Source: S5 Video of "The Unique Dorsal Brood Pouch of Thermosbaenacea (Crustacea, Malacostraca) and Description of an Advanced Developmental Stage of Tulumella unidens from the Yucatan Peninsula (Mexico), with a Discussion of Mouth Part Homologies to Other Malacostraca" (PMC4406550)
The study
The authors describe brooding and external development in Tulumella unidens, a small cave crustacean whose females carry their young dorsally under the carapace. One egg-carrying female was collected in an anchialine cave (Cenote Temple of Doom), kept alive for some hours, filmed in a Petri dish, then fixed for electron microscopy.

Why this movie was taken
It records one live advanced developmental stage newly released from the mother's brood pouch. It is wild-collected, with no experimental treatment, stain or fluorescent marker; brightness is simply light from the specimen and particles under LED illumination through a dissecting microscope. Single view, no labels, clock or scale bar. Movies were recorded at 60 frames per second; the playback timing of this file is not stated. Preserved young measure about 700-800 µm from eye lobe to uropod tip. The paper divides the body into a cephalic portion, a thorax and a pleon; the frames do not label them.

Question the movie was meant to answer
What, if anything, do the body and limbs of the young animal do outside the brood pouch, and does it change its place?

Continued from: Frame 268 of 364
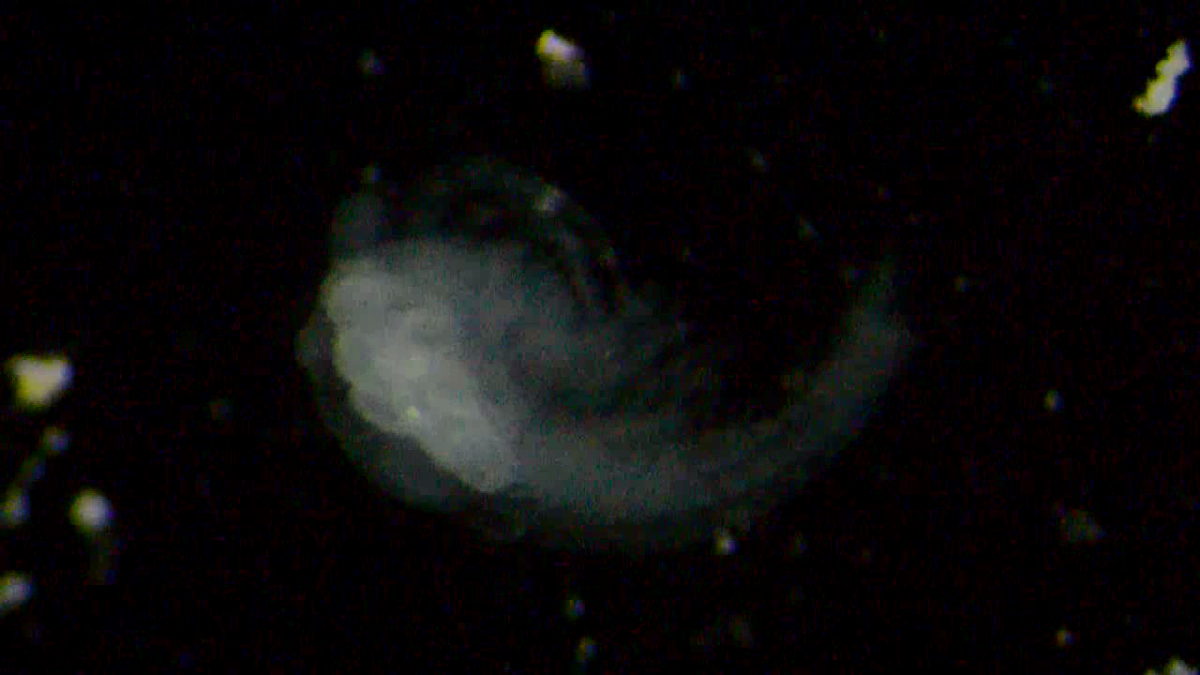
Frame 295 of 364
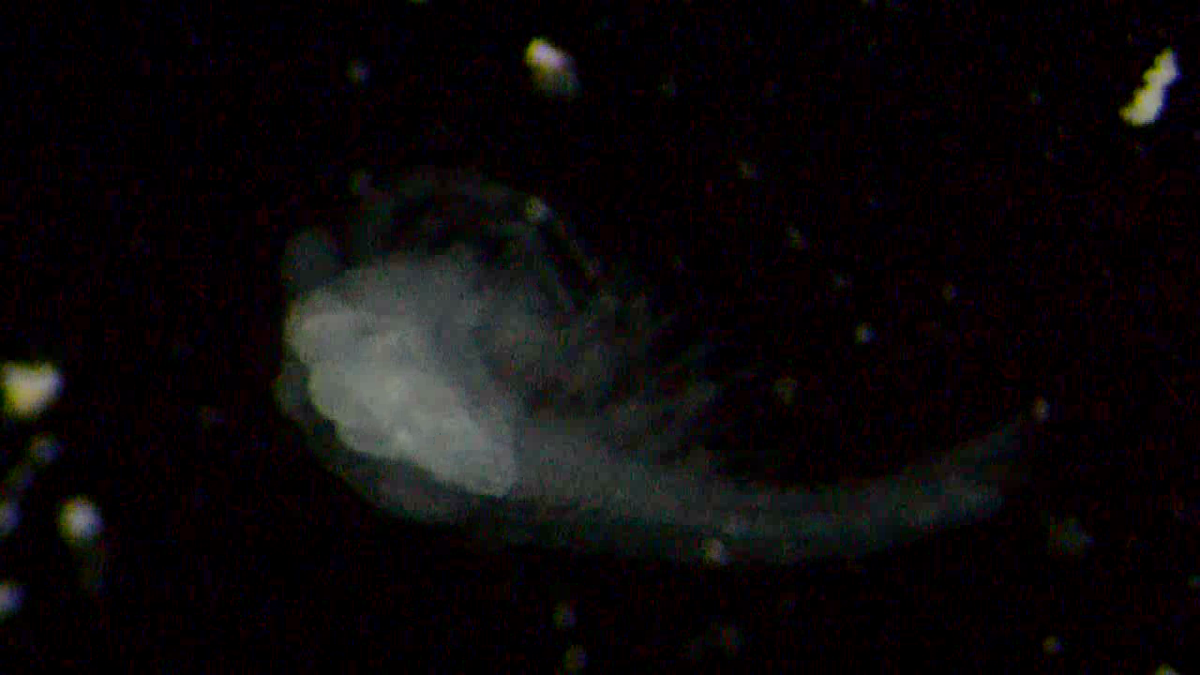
The young animal finishes re-extending in two phases: the pleon creeps open through the first two-thirds of the interval, then swings quickly outward until the body is almost straight, slightly beyond its gentle starting curve. The slowing at the end of the previous stroke was therefore not its finish. A slow phase followed by a faster one suggests a fresh burst of extensor drive, probably from dorsal muscles of the pleon, rather than elastic recoil, which should fade as the bend is released.

As the pleon swings, the eye lobes and front of the probable yolk mass tip dorsally relative to the particles, so the extension involves the anterior trunk as well. The forked tip separates into two clear branches, probably uropods spreading, though body roll could also reveal them. The thoracic limbs stand out more separately, but no beat is resolved. The mid-body barely shifts apart from the shared drift: the animal rotates and lengthens without clear travel.

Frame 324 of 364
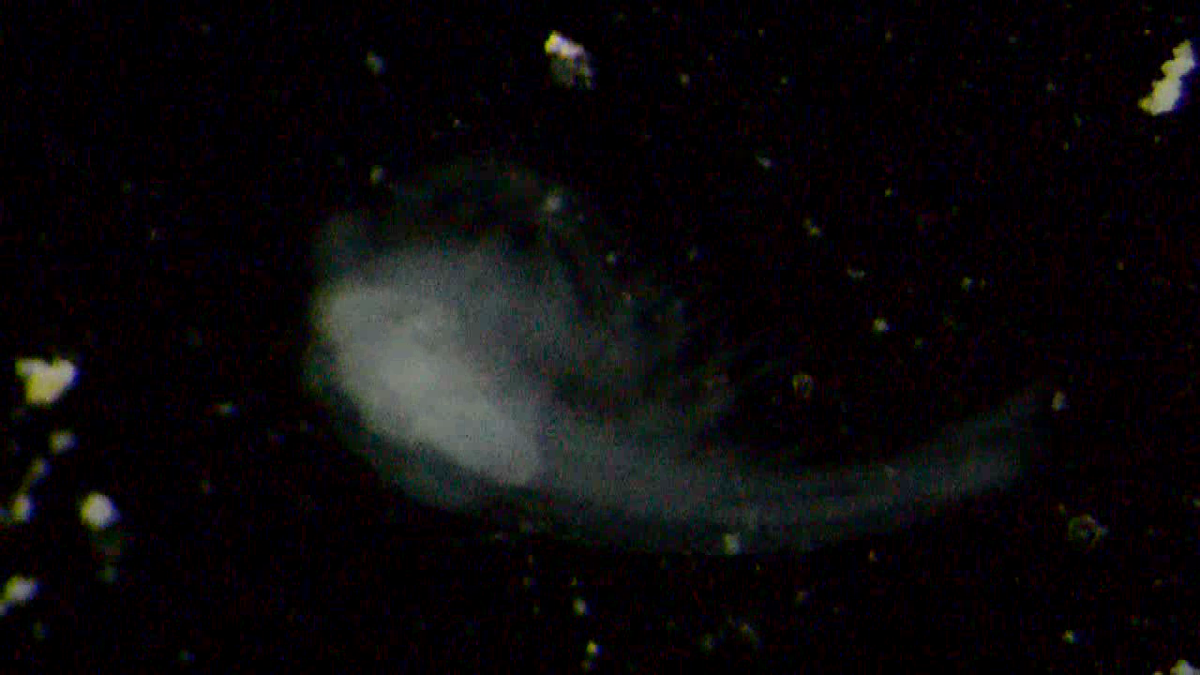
The young animal has ended its extension stroke and now holds the open posture: the pleon stays a long, shallow arc, neither straightening further nor folding back beneath the thorax. The burst of extensor drive suggested earlier has therefore stopped. Probably flexor and extensor muscles are again near balance, or the soft body simply rests where it was left. Because the animal has now held both a tight curl and this open arc, the curl is not its only stable resting shape.

Midway, the whole animal, head and pleon tip together, jumps ventrally and tailward by about 3% of its length relative to the particles and swings most of the way back within two or three frames, leaving a shift of only about 1%. Its posture does not change, so no trunk stroke drives this; probably the water or the viewing path is disturbed, as with the earlier displacement of the curl. The lobes and refractile droplets keep their arrangement while in focus, again fitting stored yolk and lipid. At the end the particles sharpen as the animal blurs, so the lost lobes and softer uropod cleft are focus effects. The thoracic limbs remain spread, without a resolvable beat.

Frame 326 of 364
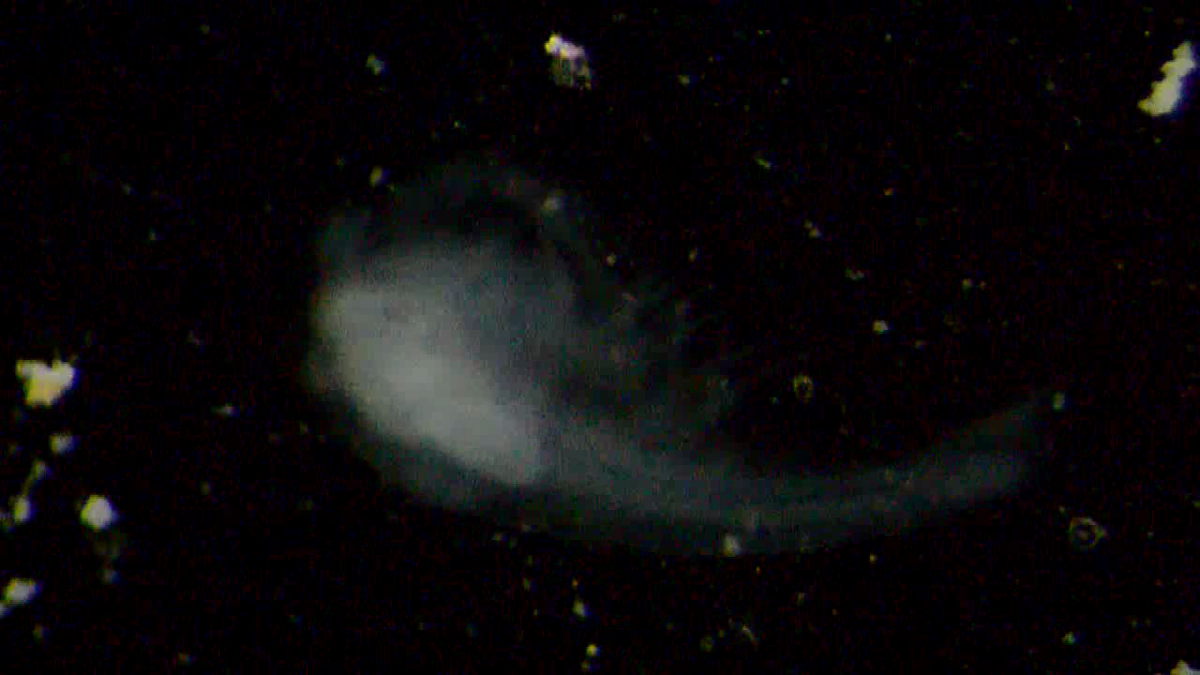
The young animal keeps its open posture: the pleon remains a long, shallow arc, the tip stays in place beside the same particles, and the head does not tip. The extension has neither resumed nor begun to reverse, although two frame steps are too short to tell sustained muscle tone from passive rest. The thoracic limb strands and the margin of the probable yolk mass blur further as focus leaves the animal, so neither limb movement nor a change in the yolk can be read from them.

The particles sharpen as the body softens, so most of them lie at a different depth, perhaps on the dish floor. They remain a good reference for dish or camera drift, but they may not trace water at the animal's level. Against that reference, the animal does not travel here.

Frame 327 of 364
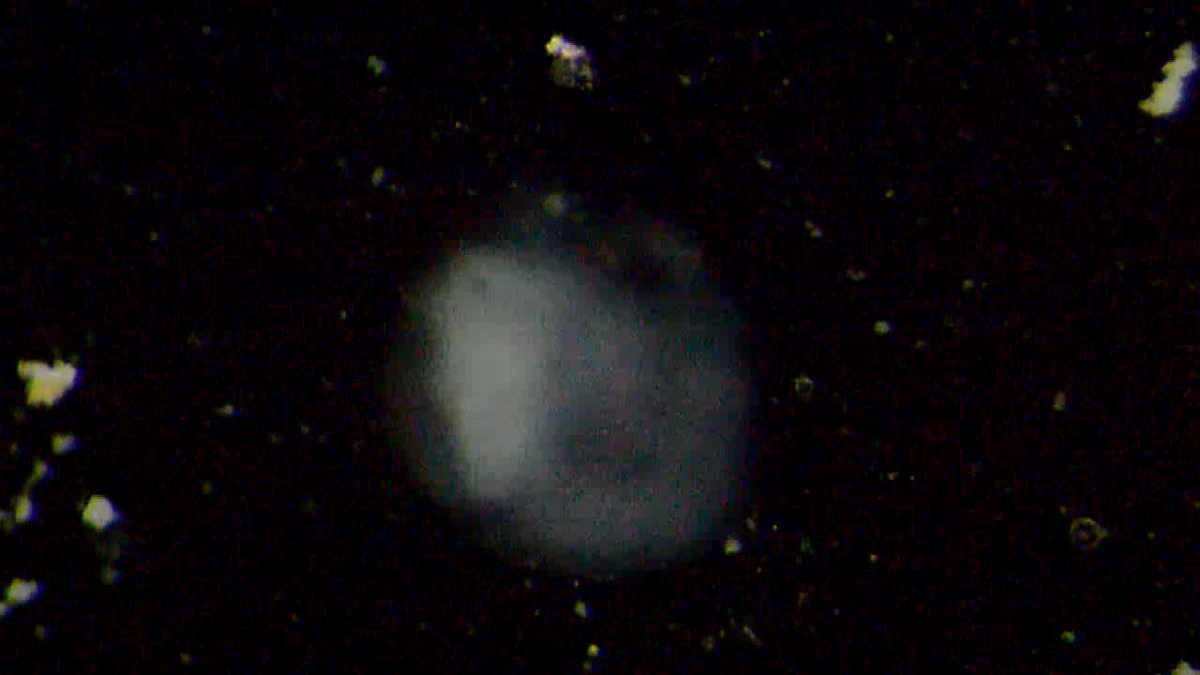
The young animal is folded again: between neighbouring frames its open arc becomes an almost closed curl, with the pleon tucked beneath the thorax. The first flexion took many frames, so this is either a far faster stroke or a stretch of time is missing from the file. The larger particles keep their places, which settles neither, but the folded body shows no motion smear and no trace of the pleon in its former place. That makes missing frames the likelier reading, and I would not calculate a speed.

Probably the ventral flexors of thorax and pleon contract together, whether in a quick flip like that of other malacostracans or in another slow curl. A second curl shows that flexion is repeatable and not a single collapse. The anterior trunk takes part more strongly this time: the probable yolk mass turns by roughly 45 degrees and shifts about a tenth of body length toward where the pleon lay. That could be slight backward thrust, but the inward-swinging pleon could balance it, leaving little net travel. Defocus hides the limbs.

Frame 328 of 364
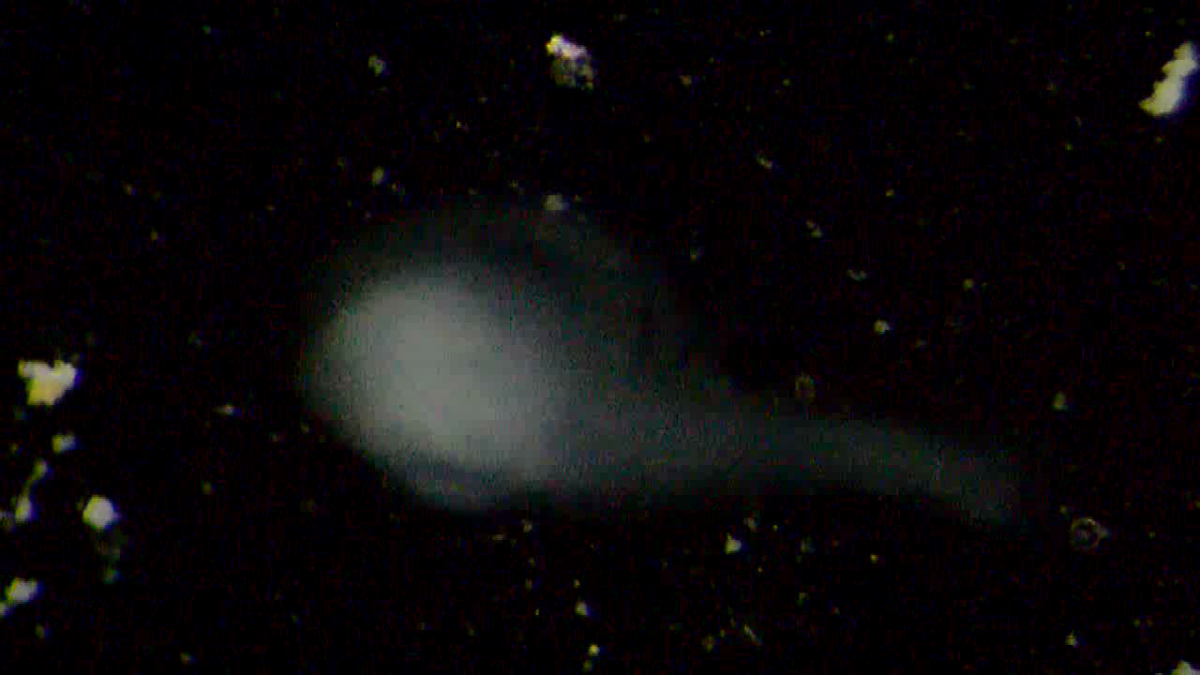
The young animal next appears unfolded: its pleon has swung out from beneath the thorax to a nearly straight body, with the tip bent slightly dorsally. Probably the dorsal extensors contract as the flexors relax, with elastic recoil possibly helping, so flexion and extension again follow one another. This resembles the paired strokes of a malacostracan tail-flip, but the extended pleon is unsmeared and leaves no trace of the curl, so frames are probably missing. I therefore cannot say how long the curl was held, or assign a speed.

The anterior trunk takes part again: the probable yolk mass turns back by roughly 55 degrees and shifts headward by a little under a tenth of body length, as the pleon reaches the opposite way. This largely undoes the previous step's shift, so the backward thrust I considered there has not yet produced lasting travel. A faint veil on the ventral side may be spread thoracic limbs, but defocus hides any beat.

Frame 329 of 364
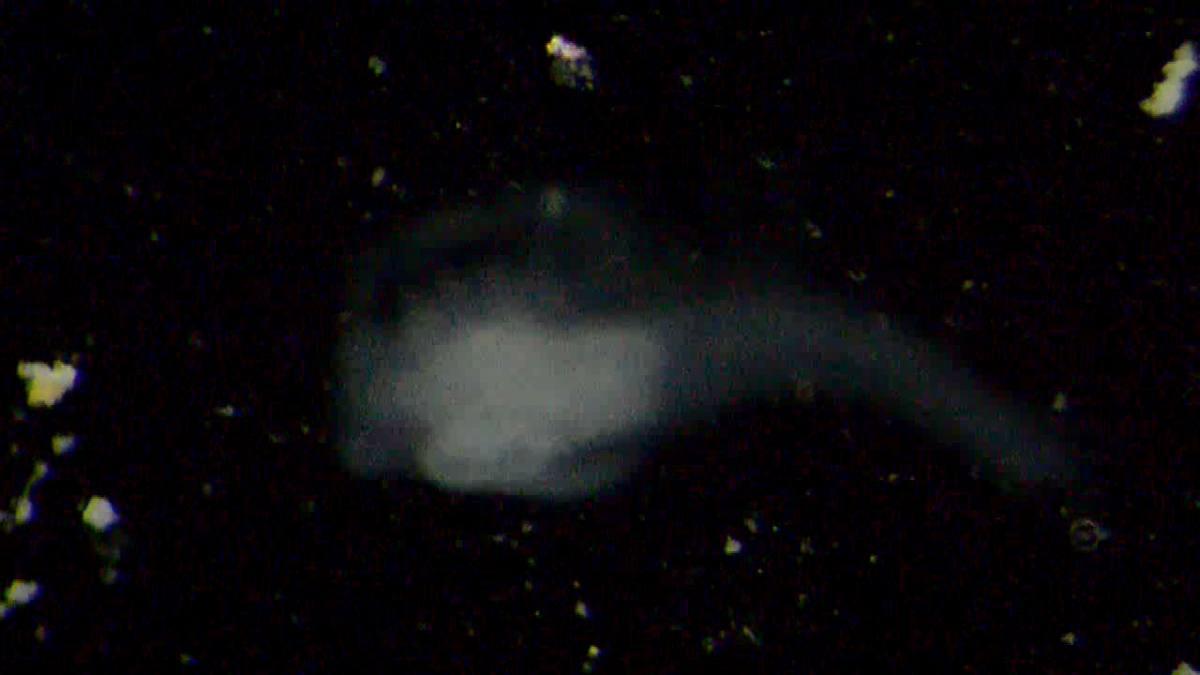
The young animal goes past straight and arches backward: the base of the pleon moves toward the ventral side while its tip stays bent dorsally, so the body is now concave along the back. Probably the dorsal extensors keep shortening after the flip, carrying the trunk beyond its resting curve. A roll about the long axis could give a similar outline, and the changed shape of the probable yolk mass, now with a step near the head, makes some roll likely.

The yolk mass turns again and shifts tailward by about a tenth of body length. The head end and the pleon tip also move tailward, by less, while the large particles stay in place. This is a small displacement of the whole animal, but single-step shifts have already reversed, so it is not yet sustained swimming.

The ventral veil now shows a darker gap near the head, which fits spread thoracic limbs changing position, actively or dragged by the trunk. Defocus and possible missing frames still prevent reading a limb beat or a speed.

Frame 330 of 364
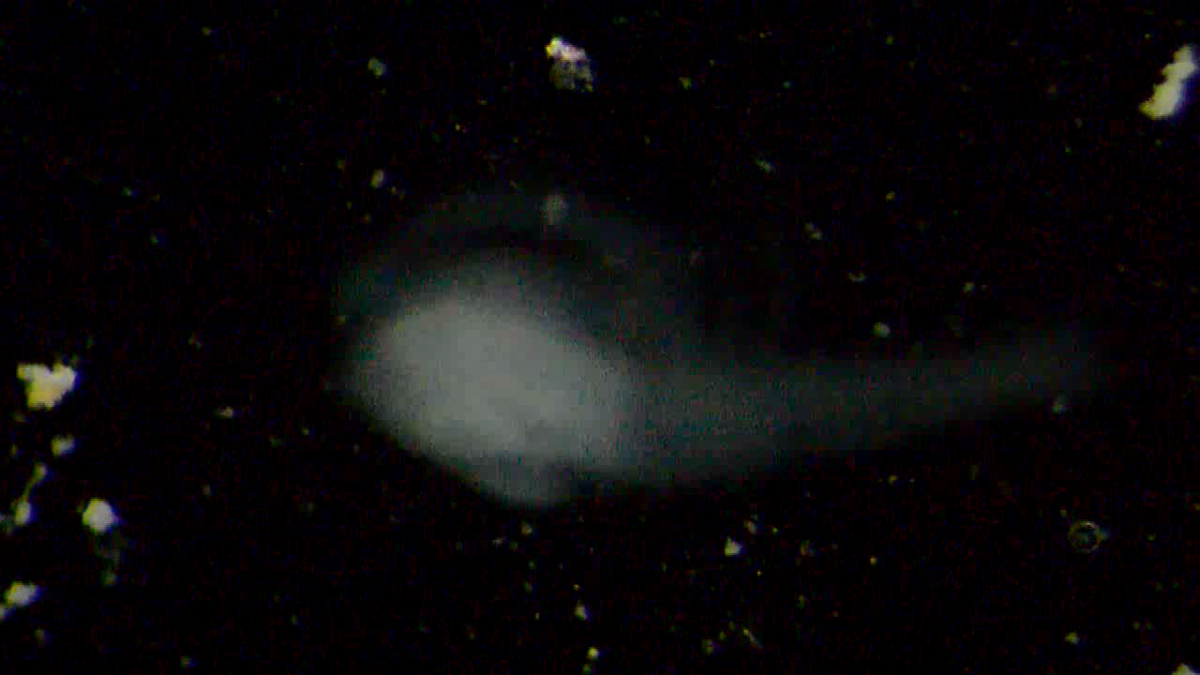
The young animal reverses its backward arch and bends gently toward the ventral side. Its pleon tip and the front of the probable yolk mass both swing ventrally while the pleon base moves dorsally, leaving a shallow ventral curve well short of a curl. Probably the ventral flexors of thorax and pleon are contracting again as the extensors relax. Recoil toward the resting curve could contribute, and probable missing frames still rule out a beat rate.

The yolk mass shifts headward by only 2-3% of body length, undoing about a quarter of its previous tailward shift, while the pleon tip stays at least as far tailward as before and the large particles stay put. Unlike the earlier reversals, this one therefore leaves the whole animal displaced: the yolk mass still lies nearly a tenth of body length tailward of where it was before the flips. That is the direction in which tail-flips push other malacostracans, although water movement at the animal's level could add to it. The mass also loses its step near the head, so some roll probably accompanies the bend.

The dark gap beneath the ventral veil lengthens tailward, probably because the trunk pulls away from spread thoracic limbs. Defocus hides whether the limbs themselves beat.

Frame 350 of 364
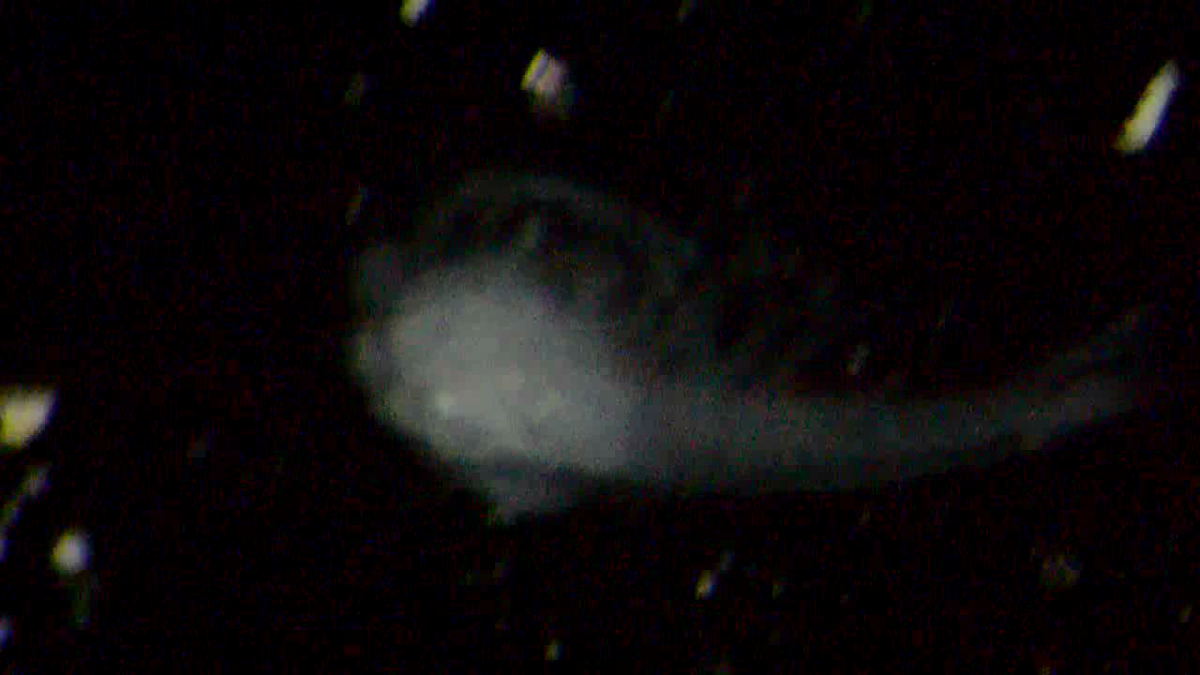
The young animal makes one last small stroke and then stops. In the first step its ventral bend deepens and the head end and pleon tip draw slightly together; over the next five or so frames the pleon opens again to a shallow ventral arc, which it then holds. Probably a weak flexor contraction is followed by extension or elastic return, and after that flexors and extensors are near balance. The pleon neither folds beneath the thorax nor arches back.

As the body reopens, the pleon tip reaches about 5% of body length farther tailward than at the start, while the yolk mass gains only 1-2%, so much of this is straightening. The mass does not return headward: the displacement left by the flips persists, but it does not grow into swimming.

As focus returns to the animal, the ventral veil resolves into long arched processes near the head and oblique strands along the trunk. This supports spread limbs, with the dark gap as open space inside their arch. They keep this broad arrangement, and no coordinated beat is evident. The two front lobes and branched pleon tip also reappear. Dorsally, a small flap stands clear of the trunk behind the head, possibly the free edge of the young's carapace.

At the end the particles streak and shift more than the animal, so a dish disturbance prevents reading that difference as travel.

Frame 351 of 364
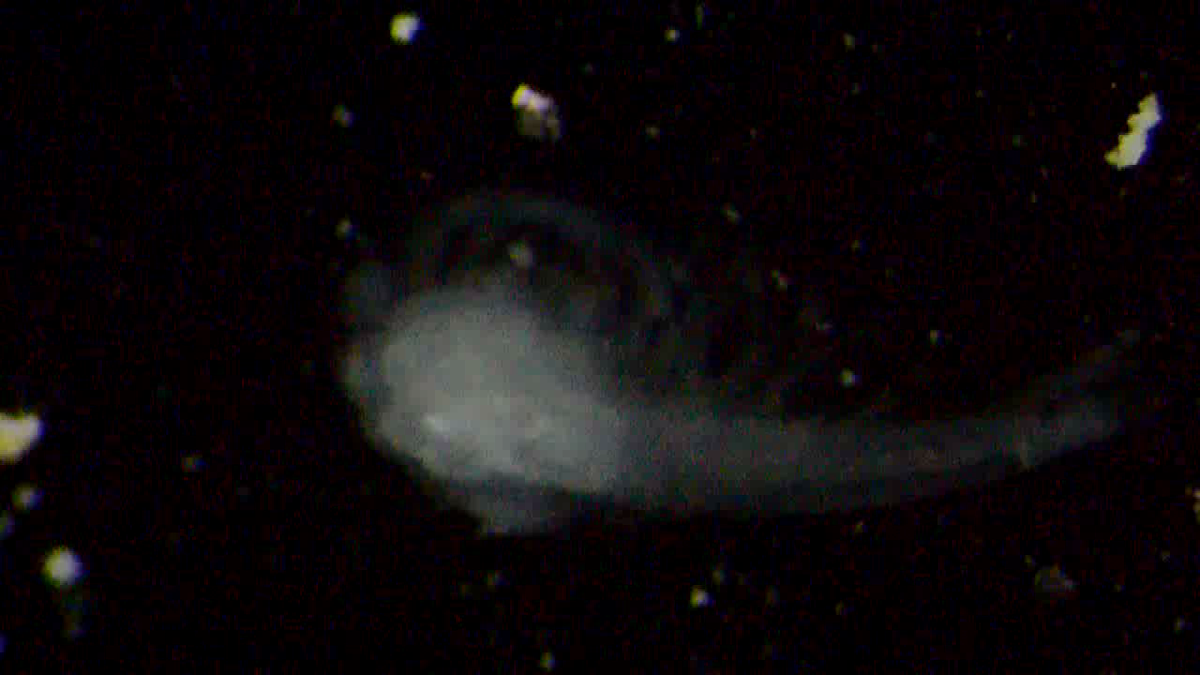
The young animal keeps its shallow ventral bend. Its pleon neither folds nor extends, and the front lobes, probable yolk mass and branched pleon tip all move with the surrounding particles, in the same direction and by similar amounts. The particles' streaks collapse back to compact points, so this is the end of the brief dish or camera jolt, not swimming. A single frame step cannot tell whether muscle tone or passive tissue stiffness holds the posture.

With less motion blur, the long processes near the head stand out as at least two nested arches, which fits several spread thoracic limbs lying side by side. A small bright body within their arch sharpens from a streak just as the free particles do, so it is probably debris seen through the gap and not part of a limb. That supports reading the dark area as clear space between limbs and trunk. The arches keep their arrangement, and no limb beat is resolved.

